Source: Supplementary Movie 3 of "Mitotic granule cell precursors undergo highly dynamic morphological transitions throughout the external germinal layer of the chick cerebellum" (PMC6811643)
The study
The authors label scattered granule cell precursors in the external germinal layer, a transient outer layer of the developing chick cerebellum, and use fixed tissue and live imaging to ask how cell shape relates to proliferation and differentiation.

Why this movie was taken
It follows one precursor in detail in living tissue. The rhombic lip was electroporated in the egg at about embryonic day 4 with Tol2:GFP, which integrates into the genome and fills a sparse subset of cells. At day 14 the cerebellum was cut into 250 µm sagittal slices, embedded in collagen and filmed by confocal microscopy (20x), one frame every 20 min; the printed clock runs from 0 to 1340 min. Single panel, displayed inverted: GFP-labelled cells are dark on white, and unlabelled cells are not seen. A blue arrow in the first frame marks the cell of interest. The scale bar is unlabelled in the movie; the matching figure gives 20 µm. The pial surface is not marked in the two frames checked.

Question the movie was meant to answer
How do the shape, processes and position of the marked cell change over time, and what becomes of it?

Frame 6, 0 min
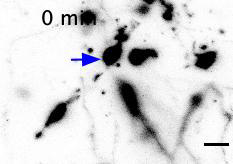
Granule cell precursors in the external germinal layer divide beneath the pia to supply the cerebellum's most numerous neurons. In chick and mouse, Sonic hedgehog from Purkinje cells sustains this proliferation. Cells leaving the cycle classically move to the inner part of the layer, grow two processes that become parallel fibres, migrate tangentially, then drop a leading process and descend along Bergmann glia to the internal granule layer. Precursors were once pictured as simple rounded cells, so the film tests whether one keeps, remodels or loses its processes, and whether it then divides, migrates or differentiates.

At the start, the marked precursor has a plump, ovoid body roughly 15 µm across and one short, thick, lobed process, so it is already polarised. The lobes may be protrusions, though GFP-filled fragments of another cell lying against it could look the same. Its immediate neighbour also has a rounded body and a single stout extension. Other labelled cells differ: one is a bipolar spindle, and others are elongated with long, thin processes, shapes that suggest migration or differentiation. One frame cannot show cell-cycle stage, and with the pia unmarked and most cells unlabelled, the process's direction relative to the surface remains uncertain.

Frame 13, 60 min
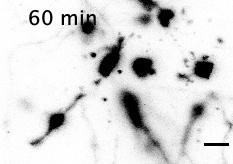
The marked precursor is rebuilding its process rather than losing it. The lobed process persists for the first 20 min. By 40 min it has become a broad, ragged cone continuous with the body, and by 60 min it is a narrow, tapered process on a more elongated cell. This remodelling makes it more likely that the lobes were the cell's own protrusions, not fragments of another cell. A small ring-like protrusion also appears at the opposite end at 40 min and is gone 20 min later, perhaps a bleb or membrane ruffle. Such rapid turnover probably reflects actin remodelling, which GFP cannot show.

The neighbour withdraws its stout extension, puts out new lobes elsewhere, then becomes rounder with one knob. That could precede mitosis, but no division is visible. The bipolar cell lengthens its processes, mainly one by several micrometres, while its body compacts. The tissue drifts as a whole, so there is no clear evidence that the marked cell has migrated.

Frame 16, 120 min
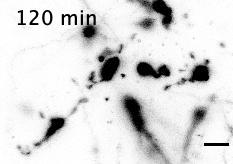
The marked precursor appears to be reversing its polarity, withdrawing one process while building another at the opposite pole. The tapered process shortens slightly by 80 min, and by 100 min only a thin remnant remains, seemingly detached from a smoother, oval body. Meanwhile, a labelled fragment that has lain just off the other pole since the start enlarges, and by 120 min a fine, branched process links it to the body. The fragment could always have been the cell's own, joined by a link too thin to see, or it could be another cell's debris that the new process has reached. Local actin assembly at one pole and collapse at the other would fit. The body stays nearly in place, so this looks like exploration rather than migration. A blurred profile also becomes distinct beside the old pole by 100 min, either a flattened protrusion or an out-of-focus cell.

The neighbour's knob swells into a second lobe as its body shrinks, leaving a narrow, bent bridge. This could be cytoplasm moving into a process, nuclear translocation or unequal division; separation is not visible. The bipolar cell briefly sprouts a side branch and reshapes one tip into a fine, forked ending, perhaps a growth cone.

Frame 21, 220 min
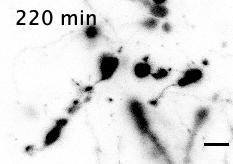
The marked precursor consolidates its new polarity: the branched protrusion built after withdrawal of the old process becomes a slender process of roughly 15 µm. A thick cone forms at its base by 180 min, then thins, leaving a swelling with fine side branches, probably a filopodia-bearing growth cone, while the body tapers into it like a teardrop. Only remnants persist at the old pole. The body barely moves, so extension is not yet migration. The process runs up to the bipolar cell's beaded one, but the overlap does not prove contact.

A more distant cell does migrate. Its process lengthens and turns behind a club-like tip; the process base swells at 140 min, then the body fills it by 160 min, advancing about 10 µm before slowing and leaving a fragment behind. This resembles the saltatory nucleokinesis of migrating granule neurons.

The neighbour rounds up and its bridge thins, consistent with mitotic rounding or late separation, but neither is established.

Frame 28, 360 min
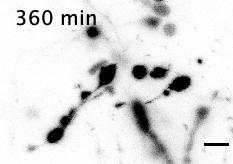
The marked precursor keeps its new polarity and begins to creep rather than leap. Its body shifts about 4–5 µm toward the process, while the growth-cone-like swelling advances by a similar distance, so the process keeps roughly the same length. The body also becomes more angular. The blurred profile that has lain beside its rear since about 100 min draws out into a separate, elongated shape; this could be its own membrane or an out-of-focus neighbour. Where the two overlap, some of the apparent creep may be the profile parting from the body.

The bipolar cell extends its process about 20 µm along the marked cell's process, ending in splayed tips near its body. This could be guidance by contact or merely a shared route.

The distant cell repeats its saltatory cycle: its tip probes past a blurred cell, the process base swells by 340 min, and the body then jumps about 6 µm. Nuclear movement following cytoplasmic dilation would fit.

The neighbour's bridge thickens into a bead before a gap opens at 360 min between two bodies, the second now enlarged. Late separation after division is plausible, but hours of connection and no visible chromosomes leave a pinched-off process possible.

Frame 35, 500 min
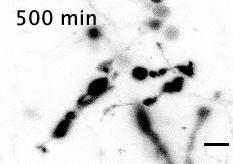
The marked precursor has switched from creeping to translocating its body. It travels about 12 µm along its process, mostly between 380 and 460 min, reaches the earlier swelling, then nearly stalls. This shift into a pre-formed process resembles nucleokinesis, probably driven by actomyosin and microtubules. Fine strands and fragments stay behind at the rear. The blurred profile also stays put, making an out-of-focus neighbour likelier. No division is visible.

The bipolar cell advances about 7 µm the opposite way, filling its own dilation, so the two bodies converge along overlapping processes. The loop between them may be an unlabelled gap.

The neighbour's two bodies touch again by 400 min, so the gap at 360 min was not a final separation. One stays round and still while the other moves off about 20 µm, trailing beads and extending a thin, growth-cone-like process. This favours two cells, but not necessarily sisters. The distant cell's swelling moves ahead of its body while its tip extends and branches, probably priming another jump.

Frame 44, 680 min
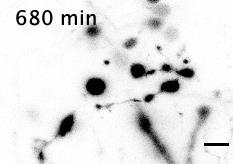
The marked precursor has abandoned its bipolar, migratory shape and become a smooth sphere about 16 µm across, probably entering mitosis. It makes little further net progress, puts out a short-lived lobed protrusion at its rear (540–560 min), and by 600–620 min is a spindle with a leading process and a thin strand at its rear. At 600 min that strand runs on to the departing blurred cell, so it could belong to either. By 660 min no process is detectable. In other dividing cells, such rounding comes from a stiffened actomyosin cortex, loosened adhesion and rising osmotic pressure. Early death could also round a cell, but there is no blebbing or fading. No division is visible yet, so the new polarity did not commit it to differentiation.

The blurred profile behind it becomes a spindle with its own leading process and moves off about 25–30 µm, so it was a separate cell, not a stationary one.

The bipolar cell loses its link toward the precursor and enlarges a splayed growth cone opposite. The distant cell's tip extends several micrometres; its body edges forward about 5 µm by 540 min but slips back about half as far by 640 min, a step that does not hold.

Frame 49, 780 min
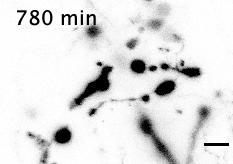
The marked precursor almost certainly completes mitosis, and the pair it leaves begins growing processes again. It stays spherical to 700 min, then by 720 min is two lobes with a waist, about 21 µm long. This fits a cleavage furrow forming within one 20 min interval, and argues against early death. The lobes lie at roughly 60° to the axis along which the parent had migrated. They press together by 740 min, as daughters often do after cytokinesis, though GFP cannot show whether a bridge still joins them.

A faint process points toward the bipolar cell by 740 min, where the old leading process lay, and by 760 min another emerges roughly opposite. By 780 min both are thick and the pair spans about 45 µm, now turned onto the parent's axis, with one body apparently pushing into the longer process. The direction therefore seems to be restored by the new processes, not set by the division plane. Faint specks on that side throughout rounding could be an old process kept as a guide, but new growth is equally possible.

The bipolar cell rounds into a sphere of about 13 µm, losing its visible link to a branched process, so it may be next to divide. The distant cell's tip splays, turns and advances; its body creeps only about 4 µm.

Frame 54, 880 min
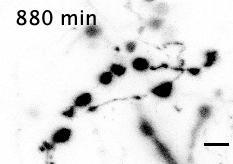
The two presumed daughters part and migrate in opposite directions, which strengthens the case that the marked precursor divided. Each builds a large swelling ahead of its body, joined by a narrow neck: one toward the bipolar cell by 800 min, the other toward the round neighbour by 820 min. The bodies still touch at 840 min, but a clear gap opens by 860 min and their centres lie about 25 µm apart by 880 min. The daughter nearer the bipolar cell moves farther, behind a ragged tip; its sister's body closes on its own swelling. This resembles the parent's translocation, with cytoplasm probably moving ahead of the nucleus, though GFP cannot locate the nucleus. Opposed traction could help break any remaining bridge. Similar shapes do not establish equal fates.

The bipolar cell has not divided: it re-elongates toward its shortened, clustered process, weakening the earlier suggestion that it was preparing for mitosis. Beyond the neighbour's beaded strand, the leading mass narrows as its turned tip swells and advances, probably by forward cytoplasmic flow.

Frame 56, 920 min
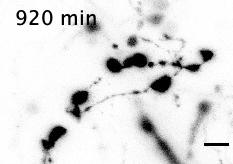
The two presumed daughters are now out of step: one translocates while the other pauses and probes. The daughter nearer the round neighbour pulls its body into the swelling it had built. The narrow neck between them is gone by 900 min as the cell becomes a broad teardrop, and by 920 min the body has rounded again about 10 µm farther on, allowing for tissue drift. It has already rebuilt a thick leading process that meets the round neighbour, though GFP cannot distinguish contact from overlap. This rebuilding suggests another saltatory cycle, probably with actomyosin and microtubules moving the nucleus.

A fine beaded strand trails behind it at 900 min, and by 920 min the visible part lies beside its sister. It could be a stretched trailing process or a bridge remnant.

The sister's body hardly advances, but its leading tip turns and splays beside the distant cell's advancing tip, perhaps sampling it. The bipolar cell's clustered process consolidates into a thick lobe continuous with its body, consistent with forward cytoplasmic flow. The round neighbour still shows no division.

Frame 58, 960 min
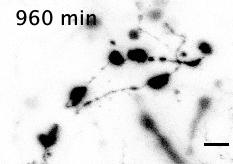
The daughters have swapped roles: the one facing the bipolar cell now translocates, while its sister stays nearly still. The neck between the advancing cell's body and leading swelling disappears by 940 min, and by 960 min the body has filled most of the swelling, a displacement of only a few micrometres. Its splayed tip collapses to thin remnants, as if absorbed by the oncoming body.

The sister has sent much of its cytoplasm into its leading process, which now lies against or over the round neighbour and is joined to the rounded body by only a faint link. The sister's profile loses roughly a third of its area as the neighbour's gains about as much, so the neighbour's swollen outline is probably the sister's own swelling, waiting ahead of a body that has not followed. The beaded strand now spans most of the gap between the daughters, favouring a stretched trailing process or persistent bridge, which GFP cannot distinguish.

The bipolar cell makes the larger move: its bulk shifts about 10 µm into its consolidated lobe, leaving a tapered rear, which supports cytoplasm moving ahead of the body. The distant cell's process holds its ground.

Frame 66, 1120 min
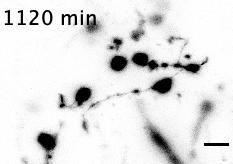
Both presumed daughters stop translocating and become more rounded, each remodelling its processes as its parent did. The daughter facing the bipolar cell appears to abort a step. A swelling re-forms ahead of its body by 980 min and persists to 1080 min, then merges into the body's tapered front, leaving a thin process with an upturned tip. Its body retreats about 4 µm. The beaded strand between the daughters vanishes by 1060 min, through retraction, breakage or thinning.

Its sister aborts a step too. The swelling it had placed against the round neighbour flows back: a broad bridge at 1040–1060 min becomes a teardrop pointing at the neighbour by 1080 min, and the neighbour returns to its former size as the gap reopens at 1100 min. A taper then points toward an old fragment nearby, and by 1120 min a lobed cluster has appeared beside that fragment as the body turns spherical, probably a repolarisation. A second mitosis about 400 min after the first would be unusually early.

Swellings along the neighbour's strand merge, split and shift, so its moving "second body" may be mobile cytoplasm instead of a separate cell. The distant cell's process turns past the first daughter and extends about 15 µm, while its body stays put.

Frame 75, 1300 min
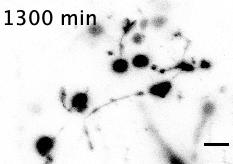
The two presumed daughters repolarise independently. The one beside the round neighbour builds a new process roughly perpendicular to its earlier direction of travel. The lobed cluster briefly spreads toward the neighbour at 1180 min, becomes a splayed tip by 1220 min, and ends on a thin, forked process about 30 µm from the body, twice its earlier reach. The body stays round without dividing, so rounding was probably not mitotic. This fits growth-cone exploration, or an early neurite; without the pia marked, the film cannot tell.

Its sister resumes the step it had aborted: a knob ahead of its body at 1140 min is a separate swelling by 1160 min, and between 1260 and 1300 min the body closes over it, advancing about 6 µm.

The neighbour's strand pulls clear of its round body, while the leading mass builds a separate swelling ahead, modestly favouring a second, migrating cell again. The distant cell extends its turned tip about 10 µm without moving its body. The bipolar cell spreads ragged lobes, then rounds again, as it did before without dividing.

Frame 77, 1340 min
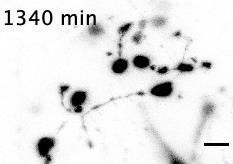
Neither presumed daughter settles into a new step; both remodel their processes around bodies that stay round to oval. The daughter facing the bipolar cell partly reverses its latest advance. Its body tapers toward the swelling at 1320 min, then by 1340 min sits about 3 µm back, with the swelling standing apart again across a narrow neck, so the closure reported at 1300 min was not a lasting step. Its upturned process gathers into a compact, wedge-shaped tip, perhaps a growth cone.

Its sister holds its roughly 30 µm process while the fork condenses into a single, solid tip and the shaft becomes beaded and clearer, consistent with consolidation rather than growth.

Along the neighbour's strand, a rear bead enlarges as the forward swelling shrinks, which again leaves mobile cytoplasm possible. The distant cell's body smooths without advancing.

The film therefore ends with one probable division and two daughters that regrew processes, but no second mitosis. Whether they cycle again or differentiate remains unknown.

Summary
Granule cell precursors expand the pool of future granule neurons while remaining motile and able to reshape their processes. Here the marked precursor began with one stout, lobed process, withdrew it by about 100 min and built another at the opposite pole. By 220 min this was a slender process with a growth-cone-like swelling, which the body followed, moving about 12 µm, mostly between 380 and 460 min. The cell lost its visible processes by 660 min, became spherical, and by 720 min was two lobes; the authors' legend calls it a dividing precursor. Both presumed daughters were growing processes by 760–780 min and had separated in opposite directions by 880 min. Each moved in steps, usually with a swelling forming before the body advanced, and both aborted a step: one drew its swelling back from the round neighbour (1040–1100 min), the other slid back without filling its own. By 1340 min both bodies were round to oval, each with a new process. Actin and microtubules probably drive this remodelling, but GFP shows only cell shape.

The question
The movie answers this well for shape, position and division, and not for fate. The precursor reversed its polarity (0–220 min), translocated along its new process (380–460), rounded (640–700), and divided (720), since two bodies then separated (860–880) and stayed apart to the end. In the paper's other two movies, precursors likewise become spheres before splitting in two. Both daughters regrew processes within about an hour of division, so having processes, or even migrating, did not mean this cell had left the cycle. No chromosome, cell-cycle or differentiation marker was present, and the pia was unmarked, so the film cannot say whether the daughters cycled again or differentiated, or whether movement was radial or tangential.

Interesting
First, the daughters emerged along roughly their parent's migration axis, one where the old leading process had lain, yet the cell had split at about 60° to that axis (720 min) and the pair turned back onto it by 780 min. The new processes, perhaps following a retained thread or an outside track, may restore direction after division. Confidence is low to moderate from one division; membrane and centrosome reporters across many divisions would test it.

Second, a beaded strand spanned most of the gap between the daughters around 960 min and vanished by 1060 min. It could be a lasting cytokinetic bridge or a stretched trailing process. Confidence is low; midbody markers, photoactivated GFP transfer or correlative electron microscopy could distinguish them.

Third, rounding did not always lead to division: the bipolar cell was spherical at 780 min but had re-elongated by 880 min, and one daughter rounded near 1120 min and then extended a process. Round cells in fixed tissue may therefore include pausing, repolarising ones. Confidence is fairly high for the shape change, lower for its meaning; live chromatin and FUCCI reporters with phospho-histone H3 staining would test it.

